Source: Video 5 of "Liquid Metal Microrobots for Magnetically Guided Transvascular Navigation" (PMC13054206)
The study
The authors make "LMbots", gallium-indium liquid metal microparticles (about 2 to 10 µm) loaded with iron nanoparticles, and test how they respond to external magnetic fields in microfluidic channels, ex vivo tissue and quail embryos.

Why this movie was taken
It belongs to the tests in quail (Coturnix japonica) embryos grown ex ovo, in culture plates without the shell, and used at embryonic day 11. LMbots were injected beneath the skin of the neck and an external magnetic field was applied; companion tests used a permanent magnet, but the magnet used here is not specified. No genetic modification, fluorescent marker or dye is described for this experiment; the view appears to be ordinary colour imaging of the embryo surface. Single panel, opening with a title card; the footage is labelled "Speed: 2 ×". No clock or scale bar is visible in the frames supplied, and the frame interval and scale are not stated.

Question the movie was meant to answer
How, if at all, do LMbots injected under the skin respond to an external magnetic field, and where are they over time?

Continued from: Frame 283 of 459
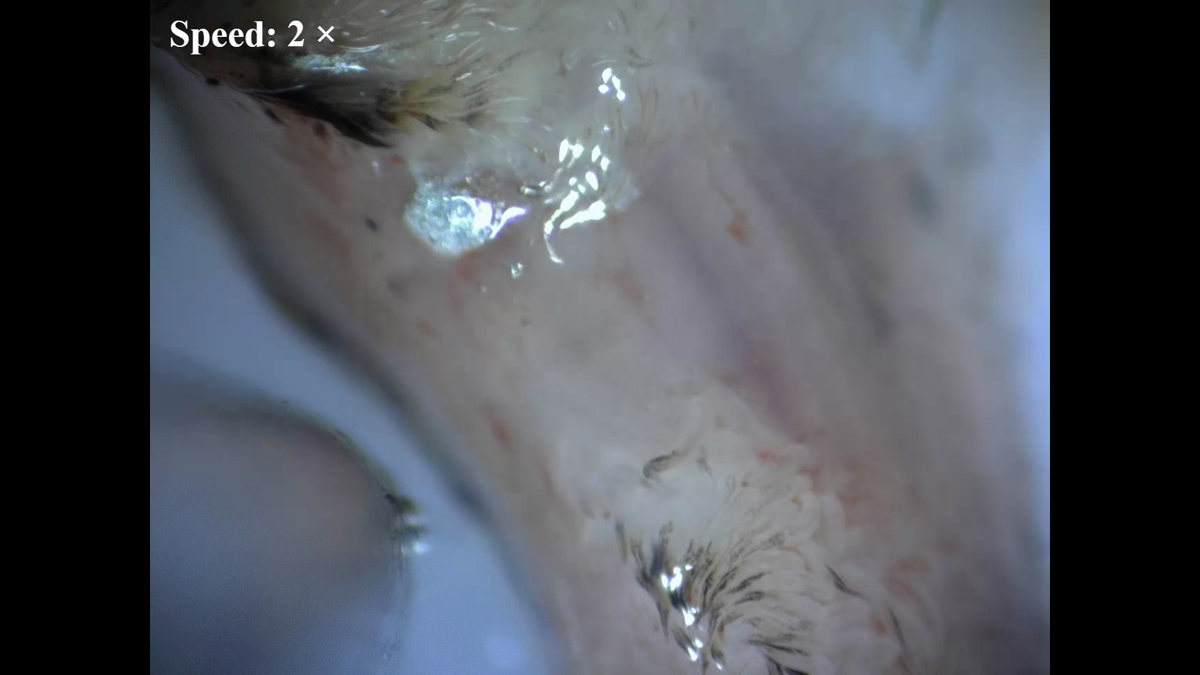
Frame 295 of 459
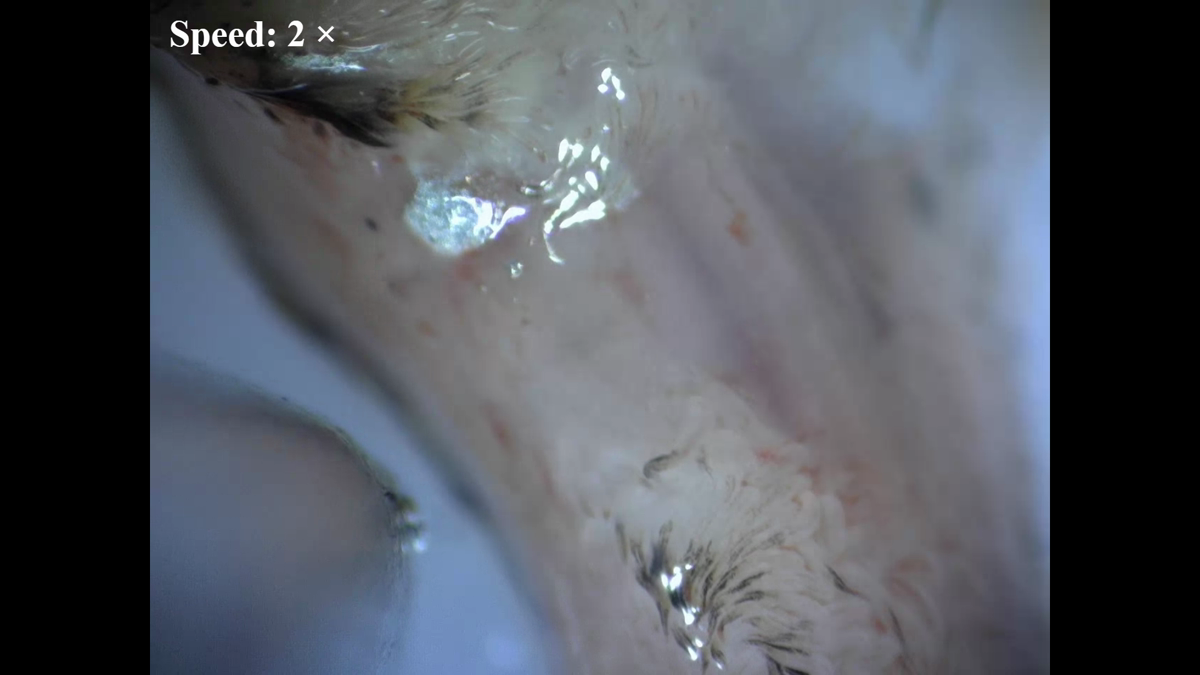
The embryo's skin and the LMbot deposit did not visibly change after the rounded body drew back. The deposit keeps its outline and its spacing from the pigmented spot, the reddened skin at its rim and the upper feathers, and no particles leave the mass. The slow recoil of the last intervals has ended within the limits of detection. The dermis has probably settled at a new balance, with the deposit still displaced from where it lay before the body first approached.

The body holds its new position, with its tip clump and upper speck fixed relative to the neck margin, so the withdrawal was a lasting step rather than one swing of a tremor or rhythmic movement. A repositioned tool would do this. The incomplete return means that elastic recoil alone did not erase the earlier shift, but it does not tell viscous relaxation of the skin from true travel of LMbots through it.

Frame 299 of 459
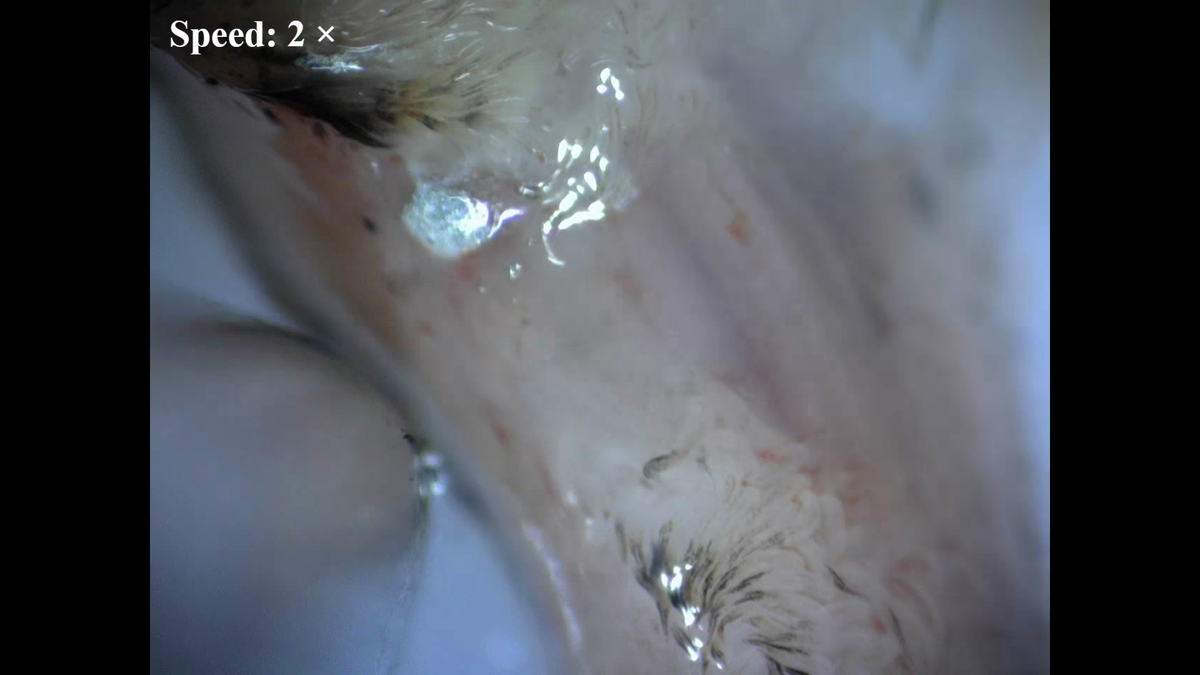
The LMbot deposit yields toward the rounded body again as the body returns to the neck margin in one rapid advance that then nearly stops. The deposit and the pigmented spot both move toward it by about 3 to 4% of the deposit's width. The shift falls to about 1% near the upper feathers and to nothing in the lower neck, and the small reddish mark between deposit and body stays still.

The approach in frame 104 gave the same pattern, and the body's retreat gave a small recoil, so the skin around the deposit responds reversibly to how close the body is. Skin nearest the body would move most if contact were dragging it. A pull acting on the LMbots and shared with nearby dermis fits better, although the spot moves about as far as the deposit, and body and margin now meet in projection.

The margin brightens and the brownish skin between margin and deposit becomes more evident, too fast for new bleeding or vessel dilation; shading or reflection by the body is likelier. The repeated advance and retreat suggests a manipulated tool.

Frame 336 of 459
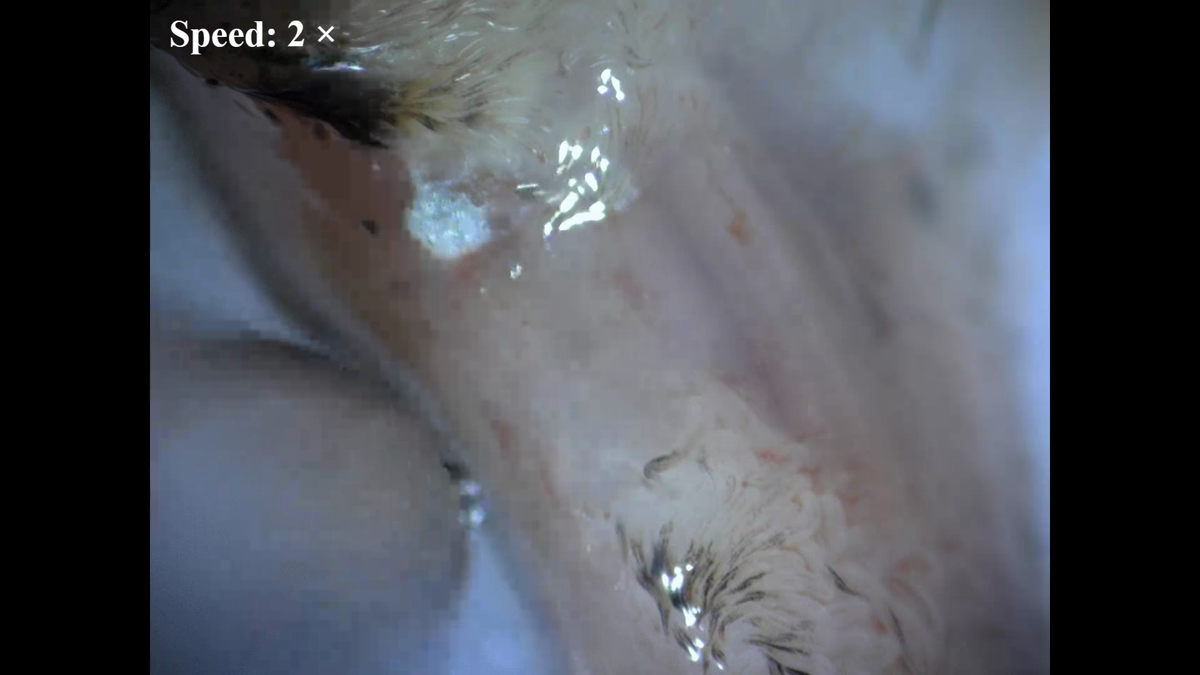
The LMbot deposit and surrounding dermis hold their position while the rounded body, after a pause, slides along the neck margin toward the lower feathers in two abrupt steps. It then stays put. The body shifts by a little over half a deposit width, but the deposit keeps its place beside the upper feathers and reddened skin to within a few percent of its width, with no trailing particles. If the body is a magnet, this sideways change in its pull is too small to overcome matrix resistance and cohesion, or image quality hides a small response.

The skin between margin and deposit darkens as wet glints vanish and the deposit loses its brightest reflections, exposing its granular mass. This sudden, widespread change fits altered lighting better than blood filling or particle dispersal.

Because the glints disappear although the body remains at the margin, they are a poor guide to skin tilt; the positions of skin marks are more reliable. The repeated slide favours manipulation, but a limb is not excluded.

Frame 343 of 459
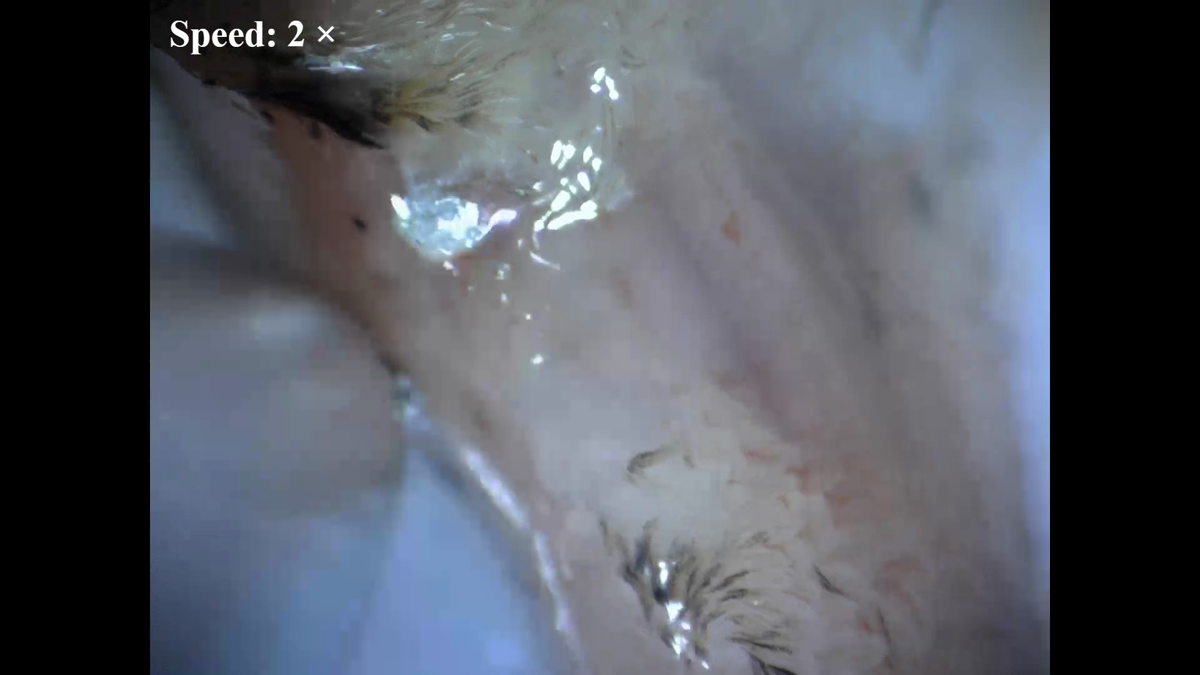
The rounded body now probably presses and rolls the neck skin. It slides back along the margin toward the LMbot deposit in an early jump and smaller later steps, meeting the margin throughout. Much of the neck shifts toward the margin, mainly later: the lower feathers by nearly a fifth of the deposit's width, the pigmented spot by about a seventh, the deposit by slightly less, and the distant reddish spot and upper feathers by well under a tenth. That is what would happen if soft dermis turned over deeper tissue.

Wet glints return along the margin, where altered lighting still contributes. New bright points beyond the deposit are probably reflections from wet skin: the farthest appears before nearer ones, which argues against particles spreading outward.

The deposit's near rim seems closer to the pigmented spot, but a new glint on that rim exaggerates this. The deposit remains one mass and, unlike in the first approach, moves no farther than the skin around it, so it is carried largely with its tissue here. A small magnetic pull is possible, but travel through dermis is not shown.

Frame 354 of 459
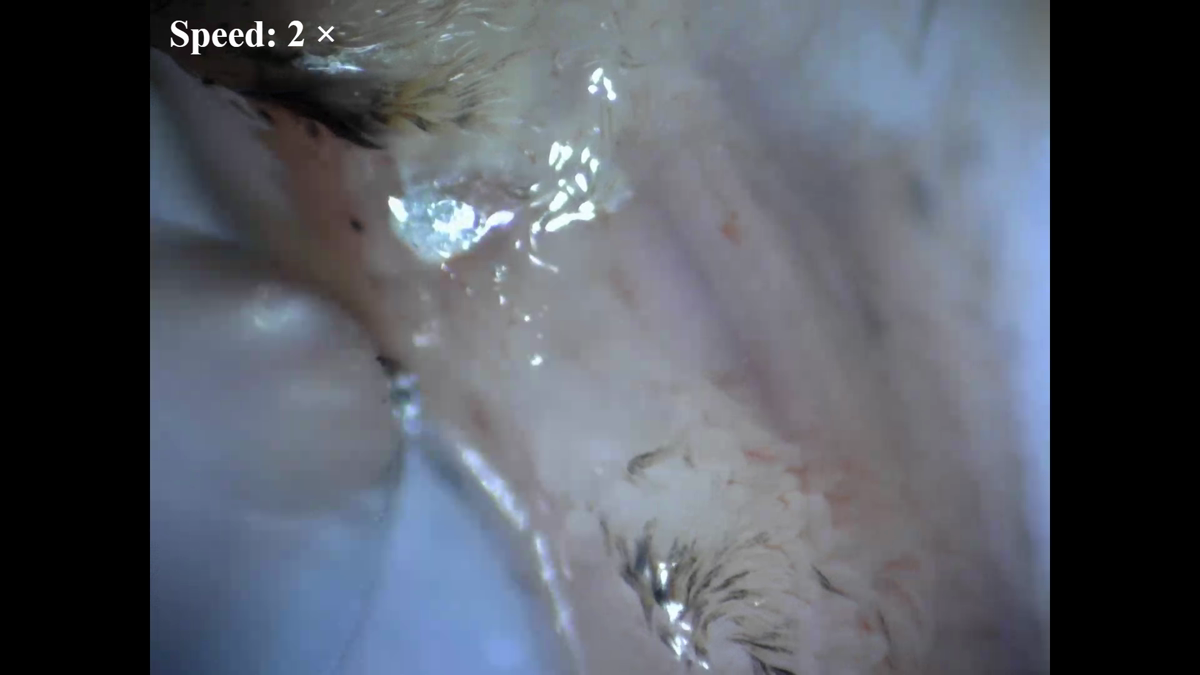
The LMbot deposit and the skin beside it creep slowly toward the rounded body, which hardly moves. The deposit shifts by about 4 to 5% of its width, the pigmented spot by about as much or slightly less, and the upper feathers by about half as much. The lower feathers and a reddish streak near the margin stay still. Displacement is again largest around the deposit, not where the body meets the skin, so a sustained pull on the LMbots fits at least as well as settling of soft, hydrated dermis under contact. Collagen would spread the strain over a short distance in either case.

The bright droplets at the body's tip have ridden on it since it first appeared. Their lower end now reaches the margin as a lengthened bead, which makes a wet bridge of fluid between body and skin likely. A pale patch appears in the skin between margin and deposit without any path leading from the mass, so it is more likely wet or tilted skin than escaped LMbots; it emerges as the image sharpens, so it may not be new. The deposit remains one mass, with no travel through tissue shown.

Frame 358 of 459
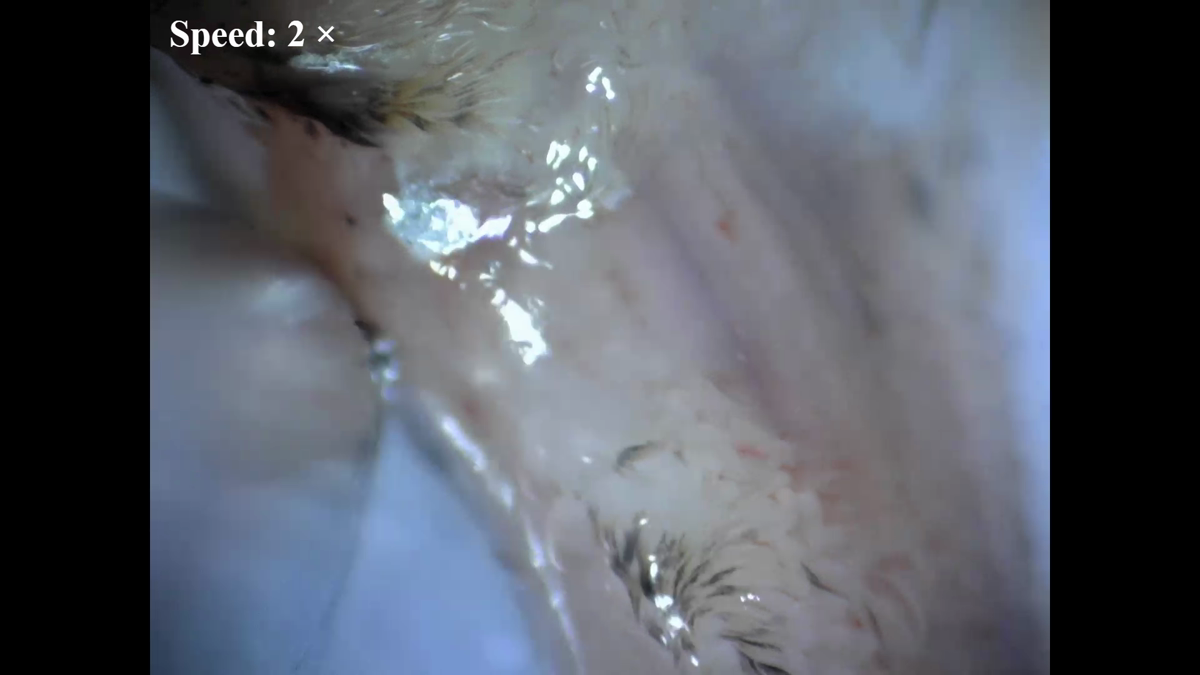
The neck skin is now turning as a sheet, carrying the LMbot deposit with it. The rounded body slides along the margin toward the deposit's level in two quick steps with a pause between. The pigmented spot shifts in the same rhythm. The lower feathers move farthest toward the margin, the pigmented spot nearly as far, the deposit and the distant reddish spot by about half as much, and the upper feathers hardly at all. The margin's outline stays nearly constant, so the skin is probably rolling over deeper tissue rather than being pulled outward. A push by the body would do this, but a twitch of the embryo's neck muscles is possible.

The deposit moves no more than its surroundings although the body is closer, so in this step passive transport fits better than magnetic migration.

A broad bright patch appears abruptly beyond the deposit where scattered glints had been, probably fluid on tilted wet skin. The earlier pale patch fades or shifts just as abruptly, supporting a reflection rather than escaped LMbots.

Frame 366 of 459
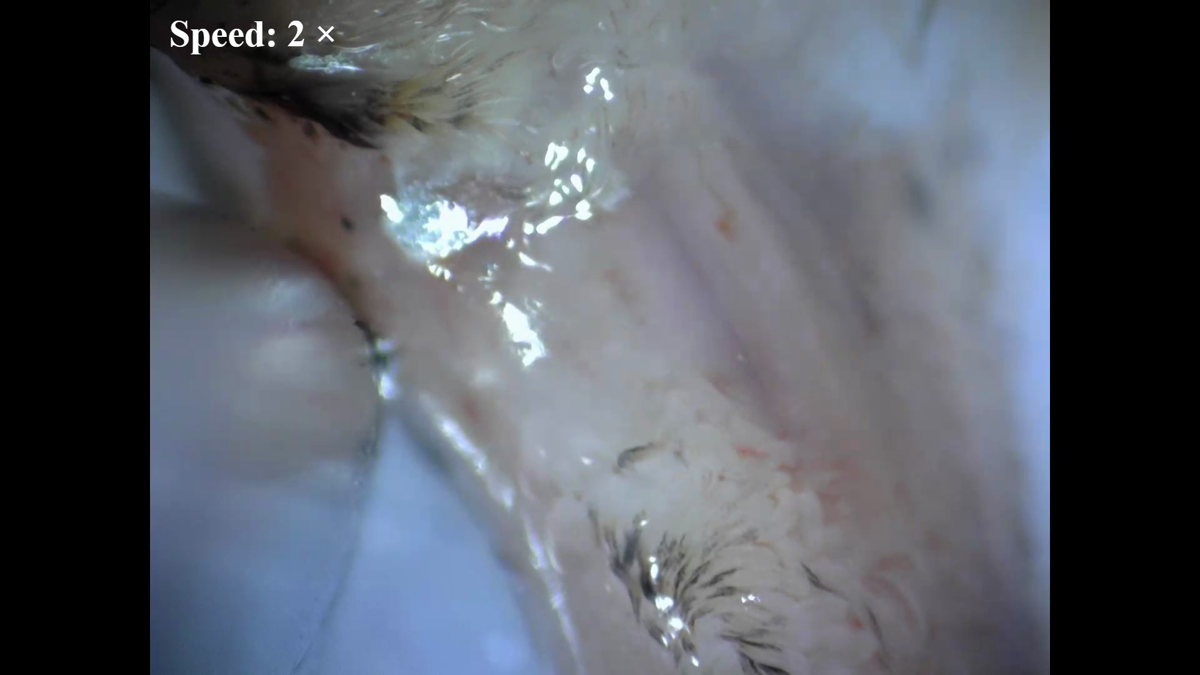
The neck has stopped turning, but the upper skin around the LMbot deposit creeps on. The lower feathers and the distant reddish spot hold their new positions, as does the rounded body at the margin. Meanwhile the pigmented spot moves by about 5% of the deposit's width, with the deposit following by about 4% and the upper feathers by about half that. The broad wet patch beyond the deposit keeps its shape, which suggests that the surface film is steady. With no spring back, the tissue is probably still held by contact or by sustained neck posture, while the skin near the deposit yields slowly.

Because spot and deposit move together, the creep does not separate a magnetic pull on the LMbots from relaxation of stretched dermis. The deposit remains one mass.

The margin looks redder and faint pink streaks emerge on the body as the image sharpens, so new bleeding or vessel dilation is unlikely. The streaks could be vessels in a limb, but skin reflected in a smooth surface is at least as likely. The fluid bead only brightens at its lower end, consistent with a persisting wet bridge.

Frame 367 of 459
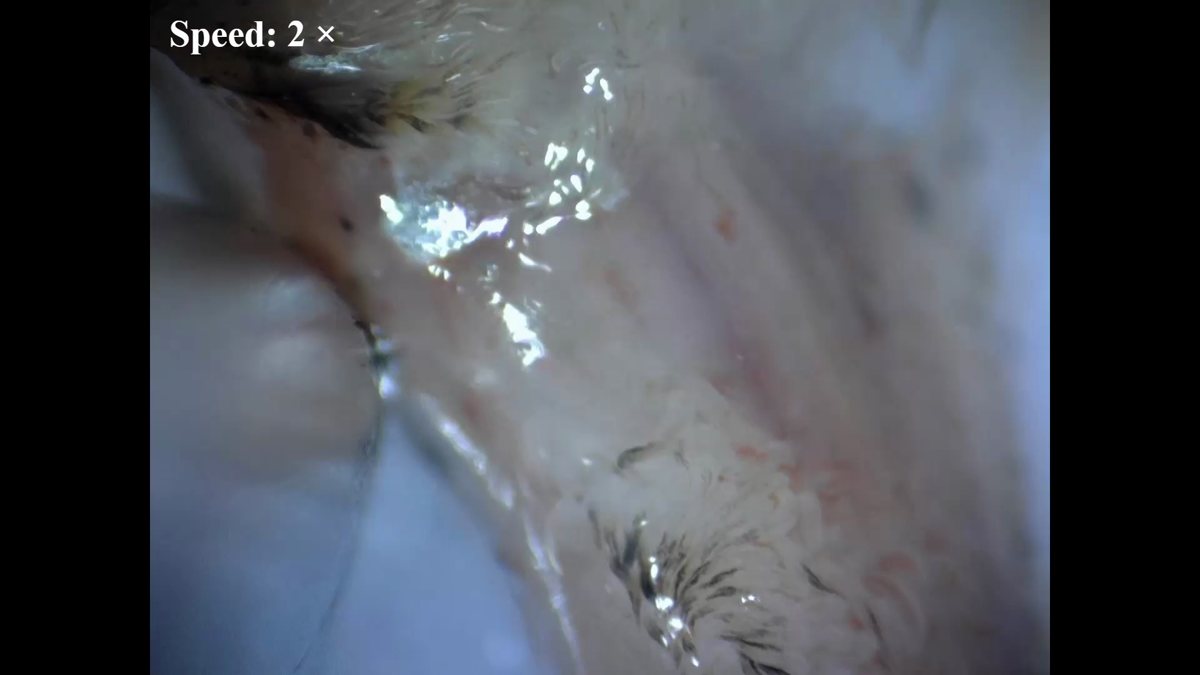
The embryo's neck and the LMbot deposit did not visibly change over this single-frame step. The deposit keeps its spacing from the pigmented spot and both feather patches, and the wet patch beyond it keeps its shape, so the skin is still held in its turned position. One frame is too brief to reveal slow creep of the dermis or a weak magnetic pull, so this adds little evidence about either.

The rounded body stays against the margin, with its dark tuft in place. A small extra glint at the upper end of the fluid bead is probably a slight change in the curvature of the film or in its reflection, not material arriving from the deposit. Reddish marks look a little clearer across much of the skin at once, which fits a shift in image colour better than vessel dilation. The pink streaks on the body become less distinct in the same step, so my frame 366 suggestion that they might be limb vessels is weakened.

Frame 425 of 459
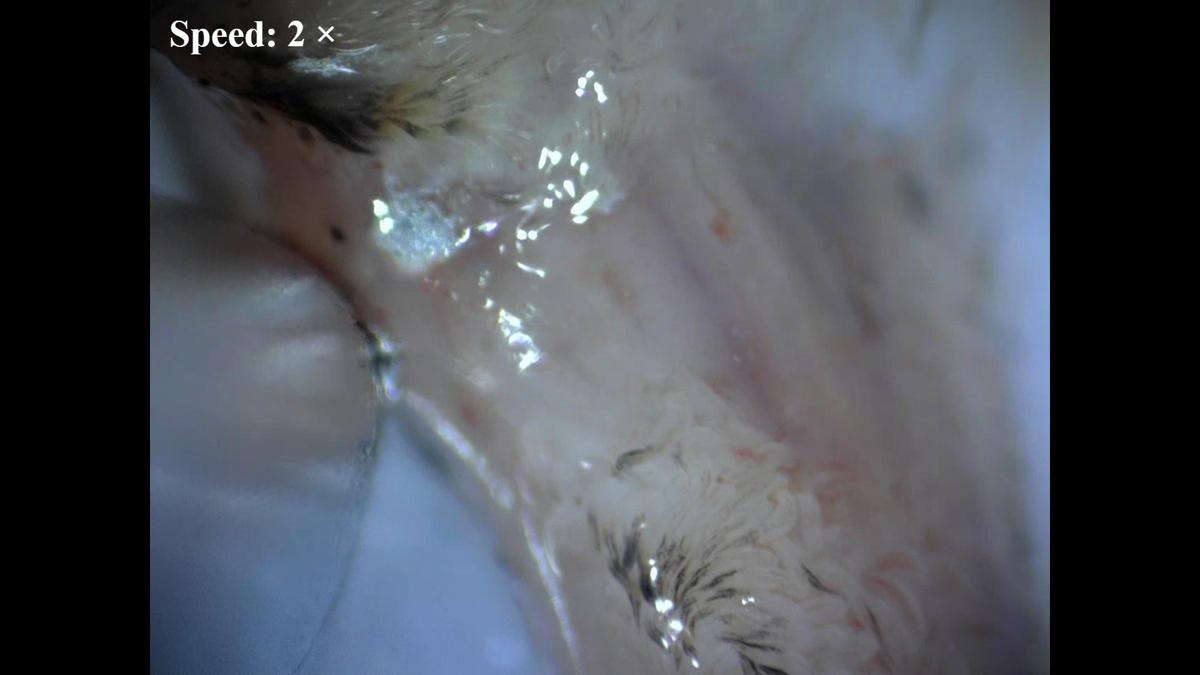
The upper neck skin is creeping slowly toward the rounded body, with the largest movement around the LMbot deposit. The deposit and the pigmented spot beside it each shift by about a seventh of the deposit's width. The upper feathers move about half as far, the distant reddish spot less, and the lower feathers and the body stay almost still. Skin nearer the contact moves no more than about half as far as the deposit. The movement is gradual and slows slightly, unlike the earlier steps, so viscoelastic dermis is yielding to a sustained load as collagen realigns and interstitial fluid redistributes.

Skin at the contact would move most if friction or the fluid bridge supplied that load. A peak around the deposit instead favours a magnetic pull on the LMbots that drags skin along, although delayed relaxation from the earlier turning could contribute. The deposit hardly closes on the spot and does not visibly travel through tissue as separate particles.

The deposit's broad glare fades progressively, exposing a compact granular mass and reddened skin at its rim. A draining film or changing tilt explains this better than particle loss or fresh bleeding. This continues the creep seen at frame 366, so the skin had not settled then.

